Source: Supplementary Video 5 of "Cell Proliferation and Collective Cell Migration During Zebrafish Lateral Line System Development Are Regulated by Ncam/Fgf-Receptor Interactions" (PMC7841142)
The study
The authors ask whether the neural cell adhesion molecules Ncam1a and Ncam1b play a part in development of the posterior lateral line. This sensory system arises from a group of cells, the primordium (PrimI), which normally travels along the horizontal myoseptum towards the tail tip and deposits clusters of cells called proneuromasts.

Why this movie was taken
It is one of several live recordings comparing knockdown and control embryos. The label reads ClaudinB::lynGFP, ncam1b-ATG-Mo: a transgenic embryo injected at the 1-cell stage with a morpholino against the ncam1b start codon. The membrane-targeted GFP (shown in grey) marks the primordium and other lateral line cells. Single panel; anaesthetised embryo in agarose, 10x objective, one image every 15 min from about 28 hours post fertilization. The printed clock (h:min) runs from 00:00 to 18:45, although the methods state 17 h. Scale bar 100 µm. PrimI is labelled in the first frame; an arrow and arrowheads in the last frame are not explained.

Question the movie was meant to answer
How does the primordium behave over time in an embryo with ncam1b knocked down?

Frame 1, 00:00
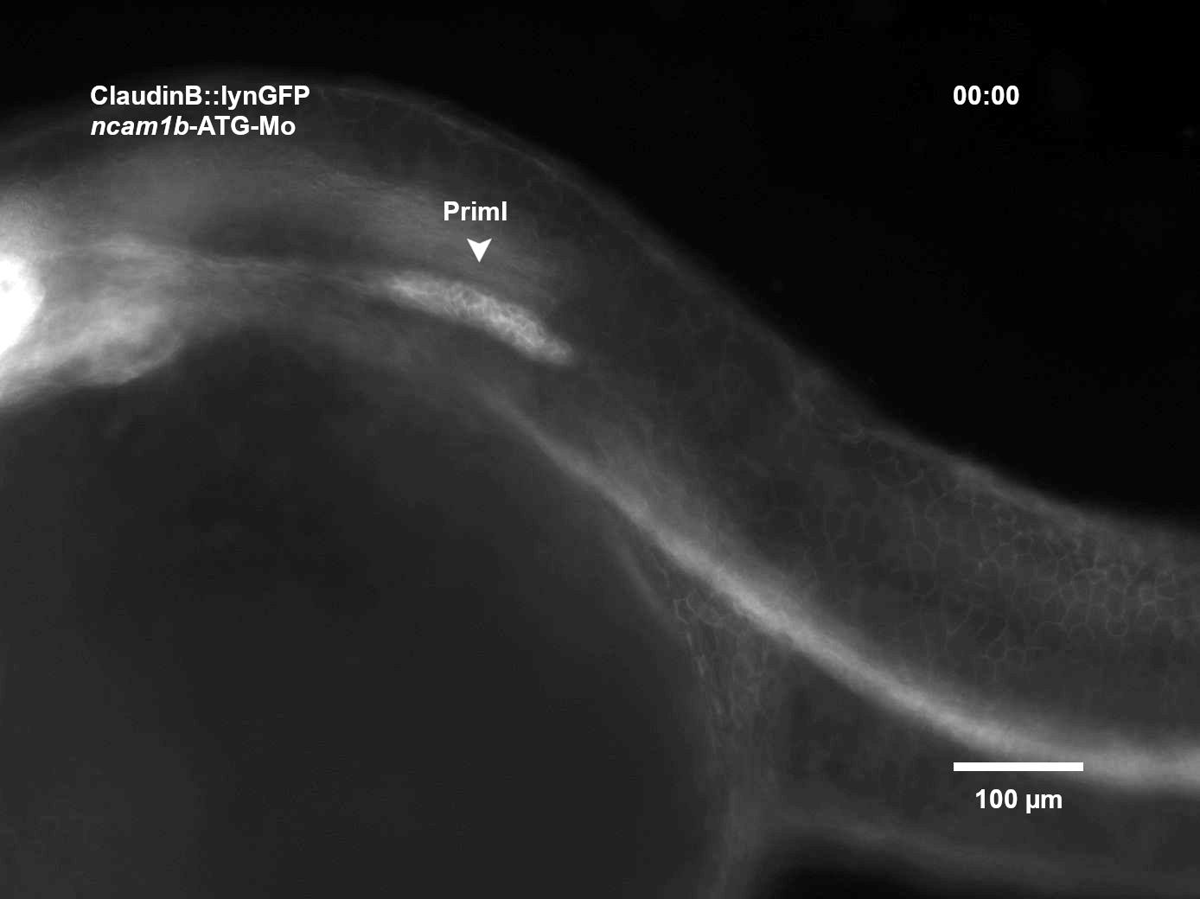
The posterior lateral line primordium is a cohesive group of roughly a hundred cells that travels through the embryo's flank while building sense organs. In wild-type embryos, its cells follow a stripe of the chemokine Cxcl12a along the horizontal myoseptum. Cxcr4b drives the advance, while Cxcr7b at the rear removes ligand, so the group makes its own gradient. Wnt signalling keeps the leading cells progenitor-like, and Fgf signalling behind them organises epithelial rosettes, which are left behind as proneuromasts. Axons and glia of the lateral line nerve follow. The cells must therefore hold together, grip their path and release clusters in turn, and knocking down the adhesion molecule Ncam1b tests whether it contributes to any of this.

Here PrimI is already an intact, compact cohort about 150 µm long, with lynGFP outlining its packed cells and its narrower end facing the tail. It lies in the anterior trunk above the yolk, with no separate proneuromast evident behind it. That position seems rostral for about 28 hpf, which may mean a late start or slow migration, or simply general developmental delay, and there is no control here for comparison. The reporter also outlines skin cells and a ventral trunk tube, probably the pronephric duct; the yolk is unlabelled.

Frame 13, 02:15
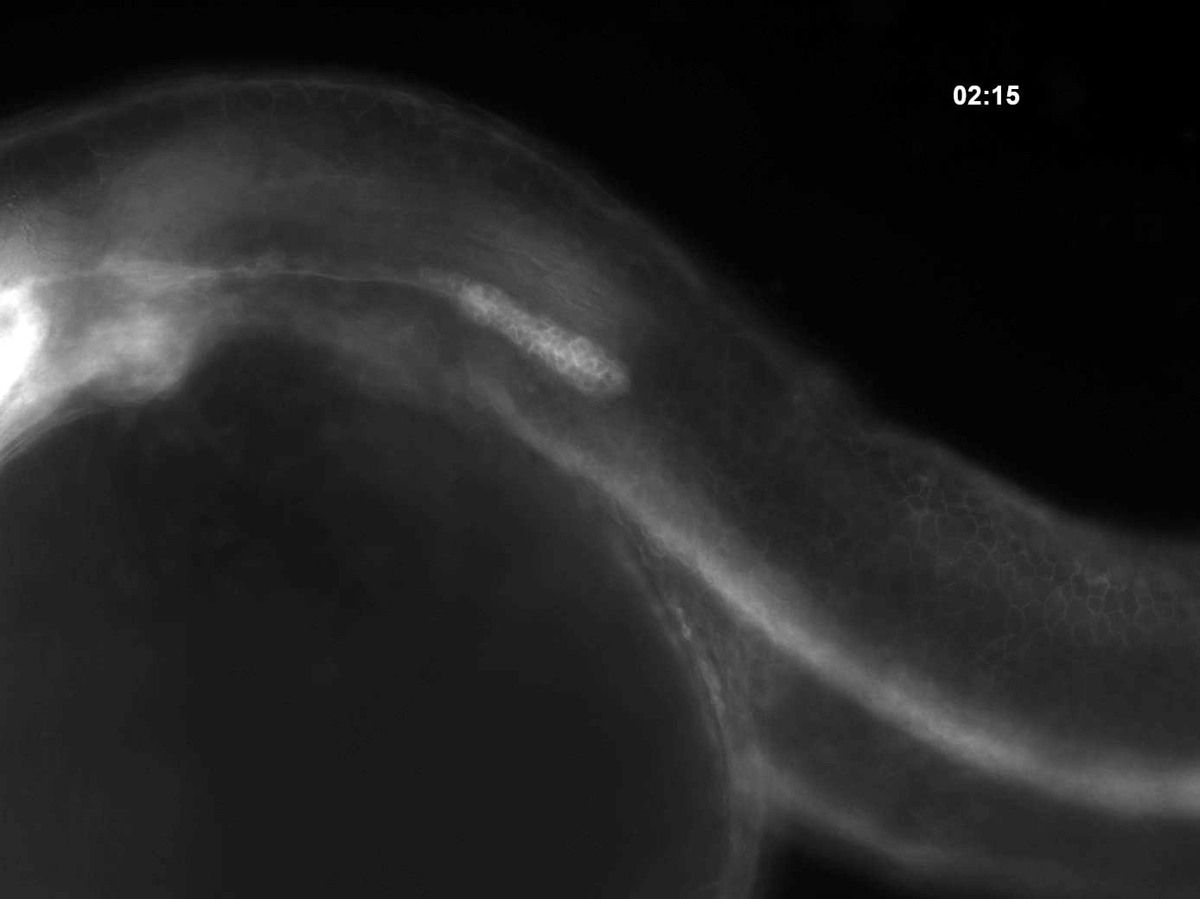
PrimI is migrating toward the tail as one cohesive unit, but slowly. Its tip and rear both advance about 50 µm in 2 h 15 min, roughly 20-25 µm/h, while the group stays about 150 µm long. Wild-type primordia typically travel several times faster, so this strengthens the earlier hint of slow migration. Small shifts of the growing embryo make the speed approximate, and without a control, developmental delay or general morpholino effects remain possible.

Because the whole group stays elongated, aligned with the flank and tailward-moving, its cells have probably kept their adhesion and enough chemokine guidance to choose a direction. Weaker traction or a weaker self-made gradient could explain the low speed, but neither is visible here. The leading end looks blunter by 02:15, which could reflect reshaping or a change of focus.

No separate proneuromast has been deposited. A thin labelled strand runs from the ganglion region to the rear of PrimI, probably trailing interneuromast cells or tissue along the nerve.

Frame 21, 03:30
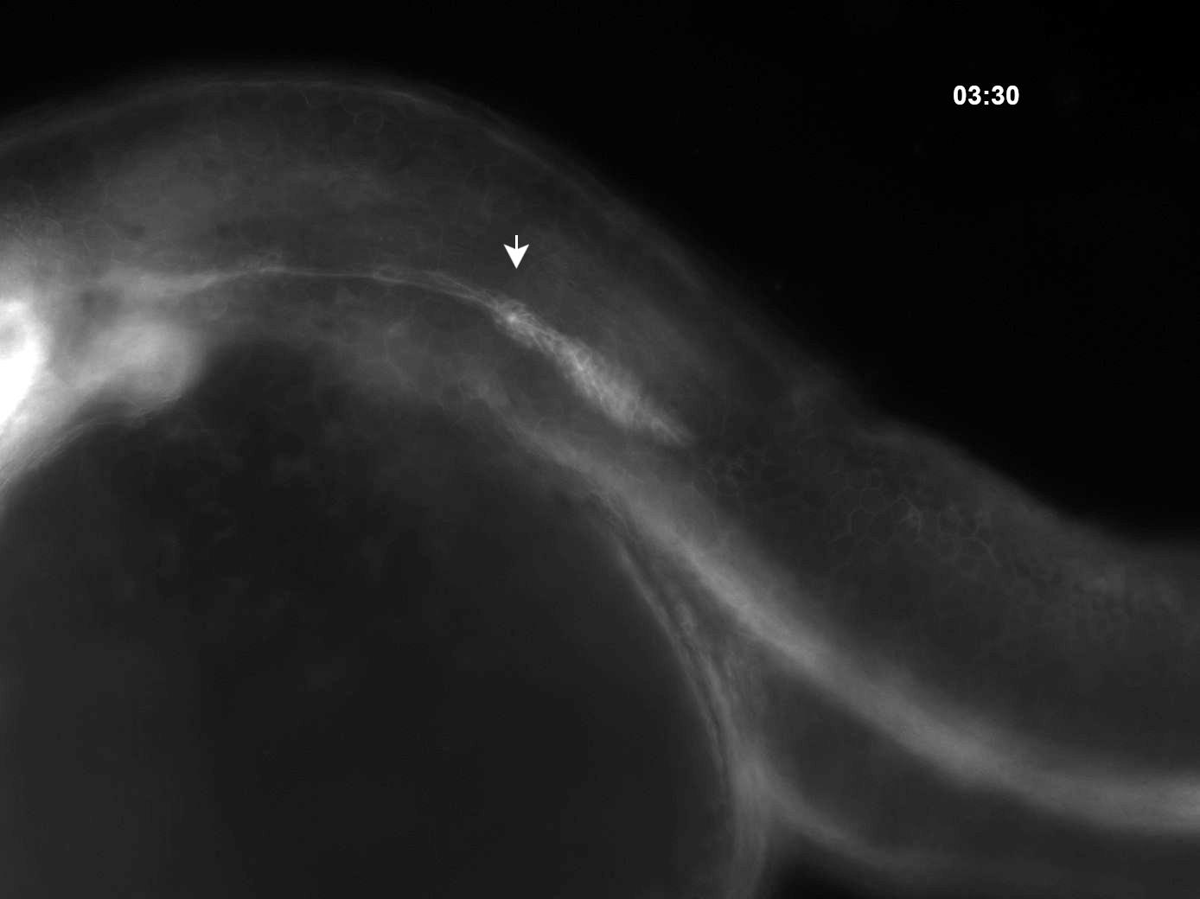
PrimI is starting to deposit its first evident proneuromast. From about 02:45, when the authors label this event, a waist forms behind the main cohort. The trailing cluster then creeps only about 10-15 µm by 03:30, while the leading tip gains about 45 µm. The waist draws out into a narrow, still continuous neck, so the cluster is slowing but has not fully separated.

A bright spot where membranes converge in the cluster is probably the constricted apical centre of a rosette. In wild-type embryos, Fgf signalling builds such rosettes, and rear cells slow as they leave the migratory state. This ncam1b-knockdown embryo therefore seems able to assemble and begin releasing a cell cluster, though subtler defects remain possible.

The tip now advances at roughly 50 µm/h, about twice its earlier rate, so the early slowness was not a fixed speed limit. The front also tapers, suggesting leading cells stretch tailward, although a focus change may exaggerate this.

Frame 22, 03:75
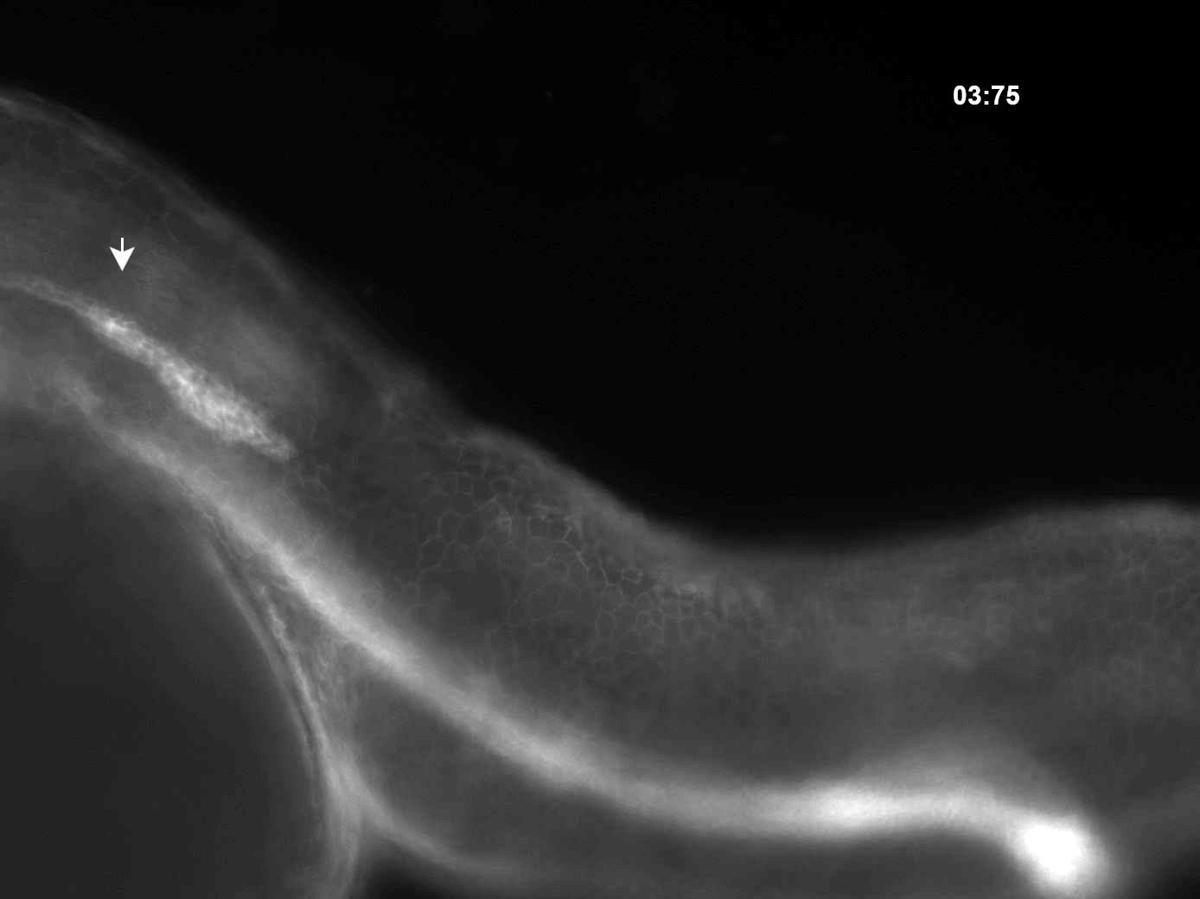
PrimI keeps creeping tailward without completing its first deposition. The field was re-centred toward the tail here, so most of the apparent displacement is not migration. Measured against skin cells and the yolk-extension junction, the tip gains only about 10 µm. If 03:75 means 3.75 h (03:45), that is one 15-min step, or roughly 40 µm/h, close to the recent pace. The presumptive proneuromast remains joined to the cohort by the neck; any difference in their advance is too small to trust. Its cells are probably still leaving the migratory state.

The leading end now looks blunter, so the earlier taper was probably transient or partly a focus effect, not lasting stretch.

The newly exposed tail shows the ventral tube ending in a bright swelling, probably the cloaca, supporting its identity as the pronephric duct. No lateral line cells are evident along the flank ahead, and PrimI is still several hundred micrometres short of the cloaca. At about 32 hpf this fits delayed migration, though general developmental delay remains possible.

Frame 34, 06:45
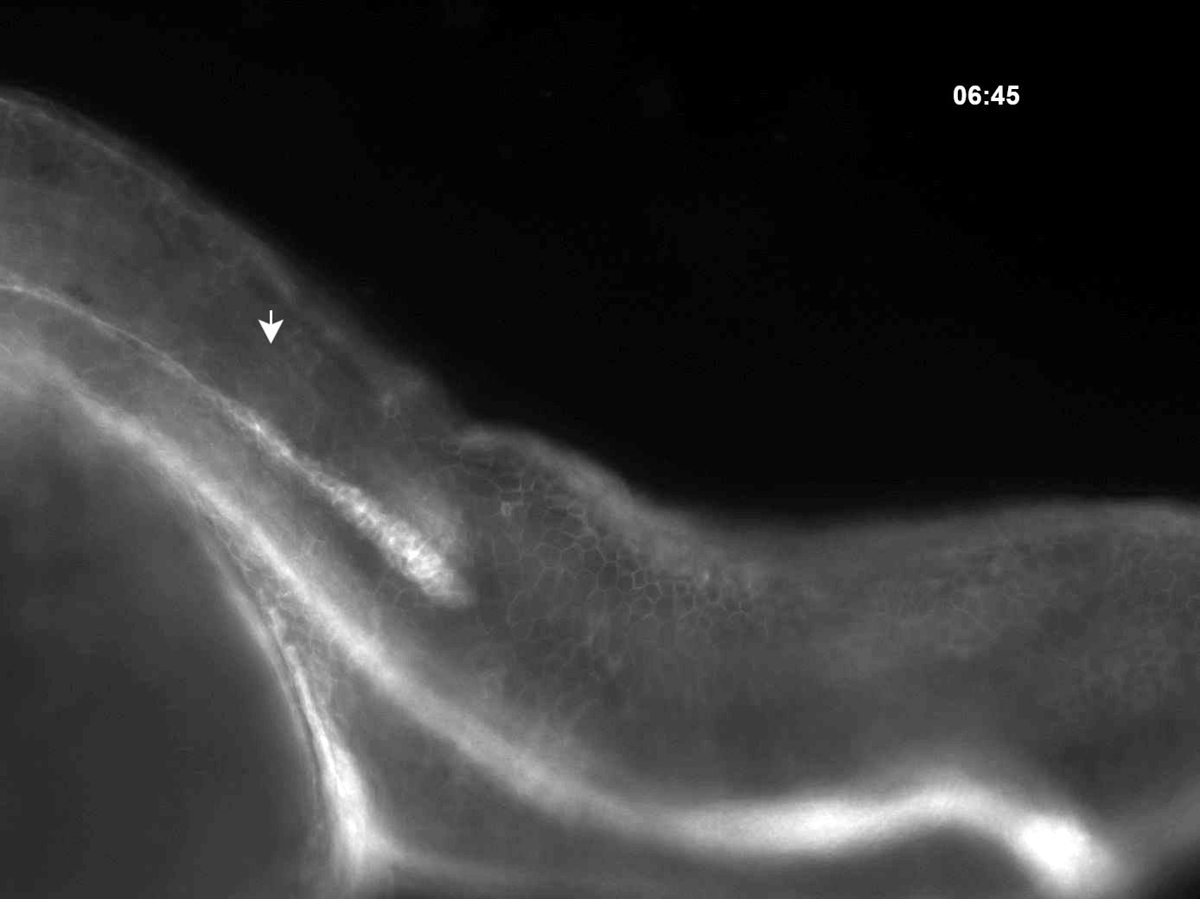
The first presumptive proneuromast is slow to settle: it trails behind PrimI and appears to draw out into a thin chain. Against stable skin cells, the cluster moves tailward by about three-quarters of the tip's advance. It still looks rosette-like at 05:45, but by 06:45 only a narrow strand with small bright spots is resolved. Some creep is normal: in the control-injected embryo of the same study the first deposit also slides on for hours while compacting, but at only about a quarter to a third of the tip's pace. Deposition has thus begun here but lags.

The cells may still be pulled through intact junctions with the cohort, or may retain their own motility. Rosette maintenance may also be weak, so cells spread along the path like interneuromast cells. The frames cannot separate these, and focus may exaggerate the thinning.

PrimI averages roughly 60 µm/h, but unevenly: about 40 µm/h between 04:30 and 06:00, then nearly 80 µm/h to 06:45. Its main body first shortens as the neck lengthens. In the final surge the rear lags, leaving the cohort longer and slimmer. Guidance and cohesion thus persist in this embryo.

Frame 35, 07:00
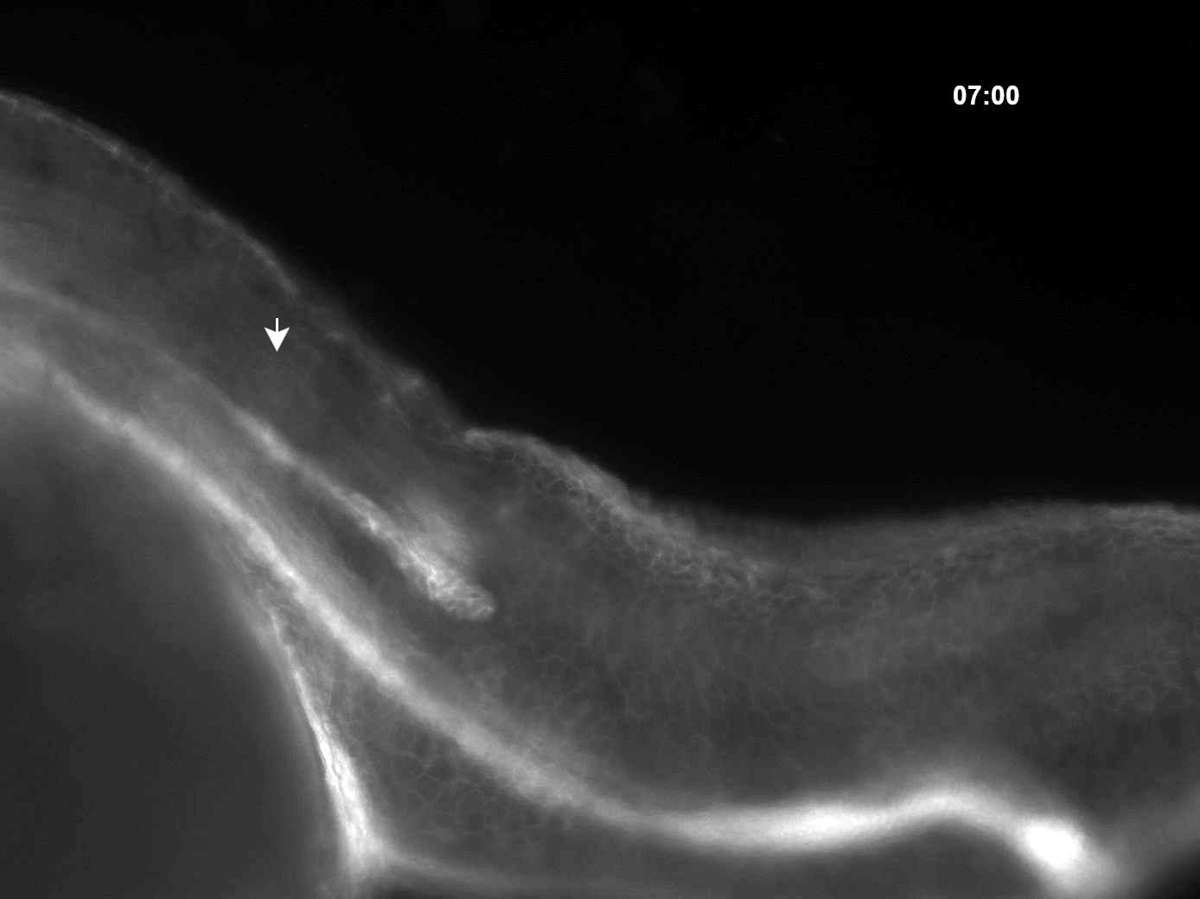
PrimI keeps advancing while its first cluster lags behind, so the two are separating rather than merging. The leading tip gains roughly 20 µm in this 15-min step, continuing the recent fast pace, whereas the trailing cells appear to shift about half as far and the neck between them looks longer and thinner. That fits rear cells losing motility while junctions or a strand of stretched cells still tether them to the cohort.

The trailing cells now form a distinct, if blurred, swelling, so part of the thinning seen at 06:45 was probably due to focus, which differs between these frames. Slow, incomplete deposition remains the safer reading.

Leading cells, now in better focus, form a rounded, tightly packed front with continuous membrane outlines. Cohesion at the leading end thus appears preserved despite ncam1b knockdown. The slimmer rear may reflect tissue being drawn out, but defocus could also explain it.

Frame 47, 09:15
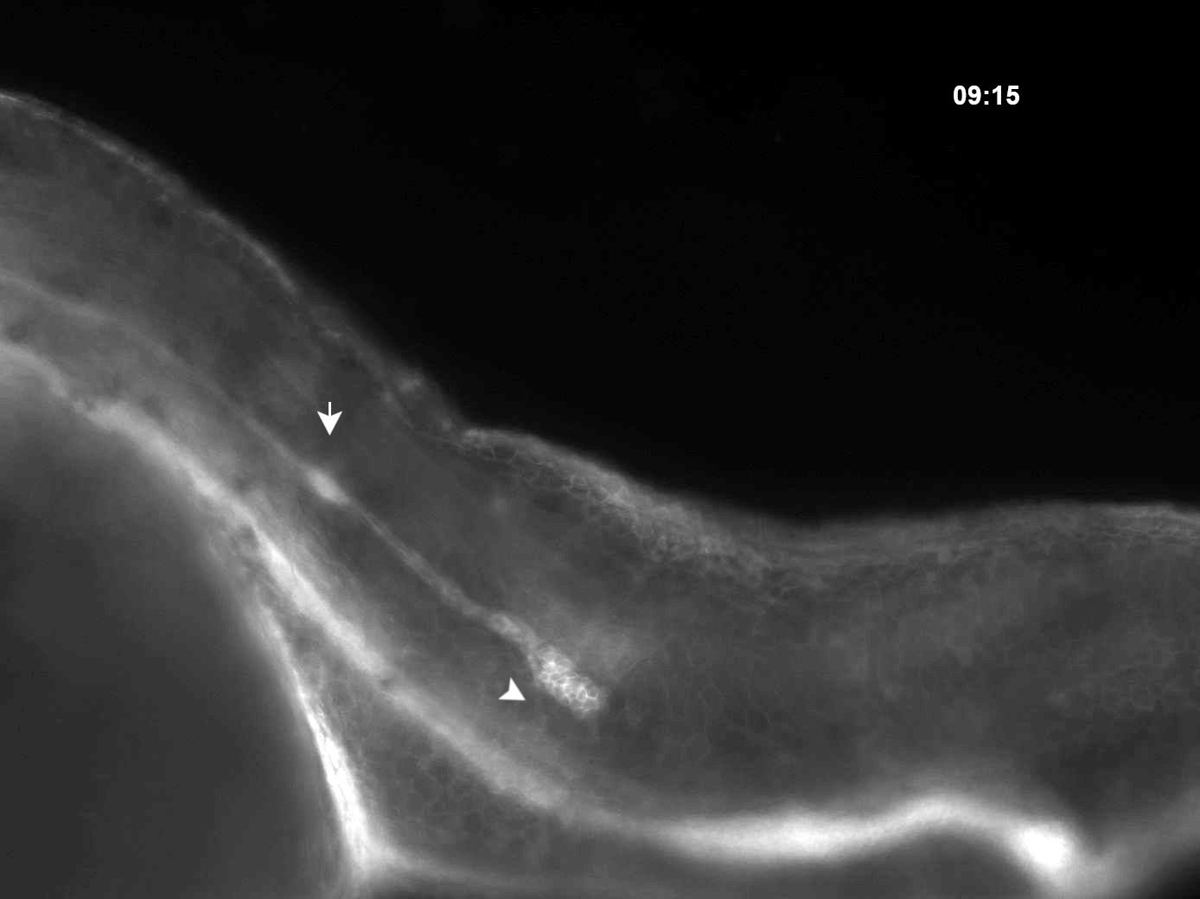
PrimI is leaving its normal path. Its cells keep a nearly straight, increasingly ventral course where the body axis bends toward the tail, and the authors mark it leaving the horizontal myoseptum at 08:45; it has not reached the pronephric duct. The duct also expresses Cxcl12a, and in mutants lacking the myoseptal stripe PrimI can travel along it, so a weakened or interrupted stripe is one possible cause. Poorer contact with the path or the bent trunk could also contribute, and chemokine is not visible here.

The tip slows as this happens, from roughly 65 µm/h before 08:00 to about 35 µm/h by 09:15. The leading cells remain tightly joined, with clear membrane outlines, so guidance seems to fail before cohesion does.

The first cluster persists as a small, spindle-shaped swelling, supporting slow deposition rather than dissolution. It still creeps tailward at about half the tip's average pace, slowing as it goes, tethered by a lengthening strand of probable interneuromast cells. The main body shortens, probably because rear cells feed this strand.

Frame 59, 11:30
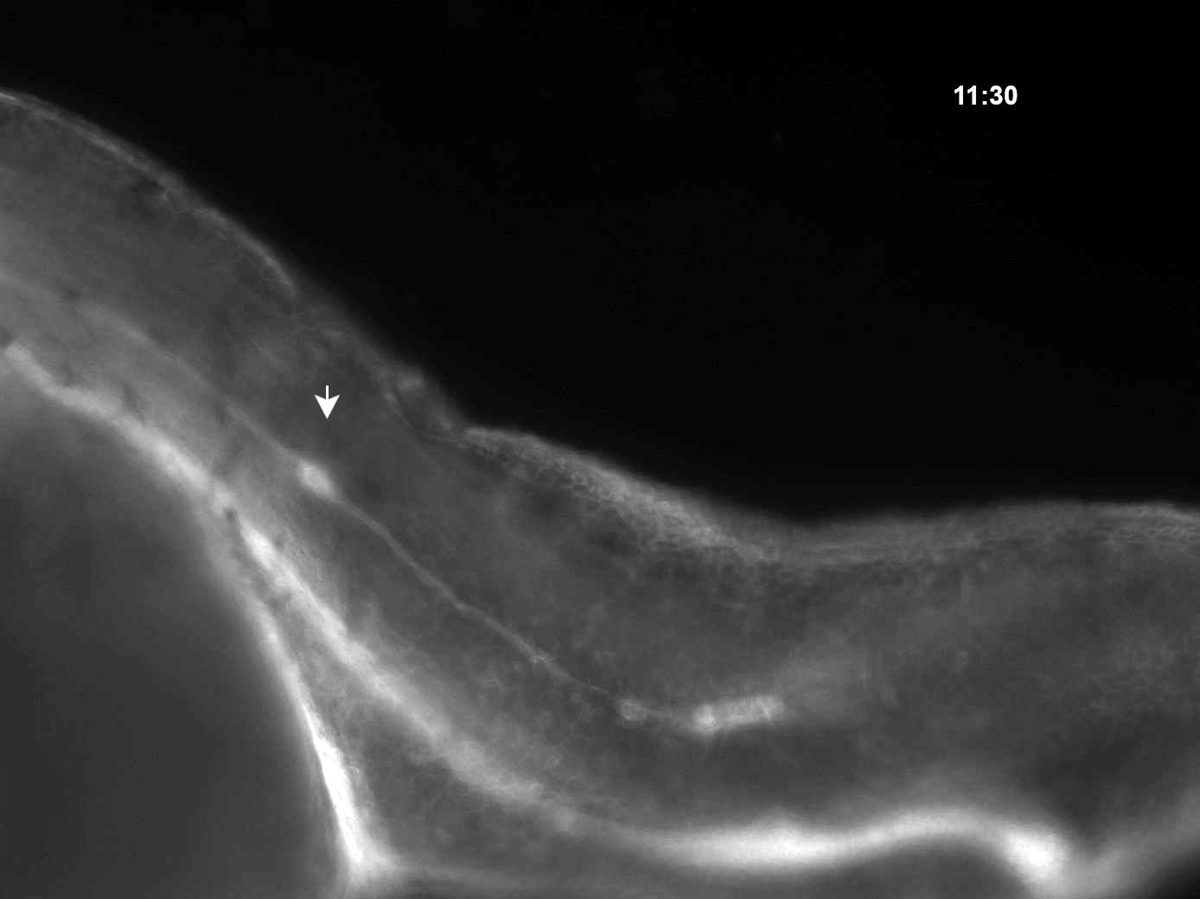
PrimI recovers its course: its cells turn away from the ventral path and realign with the tail axis, which the authors mark at 09:30 as a return to the horizontal myoseptum. The front has bent tailward by 10:00, and the rest follows the curve. The tip speeds up from about 20 µm/h to roughly 70 µm/h, so the guidance failure I described was temporary. Leading cells probably regained the Cxcl12a stripe or better contact with their path, though neither is visible.

The first cluster has stopped moving tailward and become compact, so this proneuromast has finally settled, late but apparently normally placed behind a thin strand of probable interneuromast cells. A small rounded clump now trails PrimI; it may be a second, undersized deposit.

The main cohort is down to about half its original length, probably because cells were left in the strand. A blurred glow travelling just ahead may be the opposite side's primordium, out of focus.

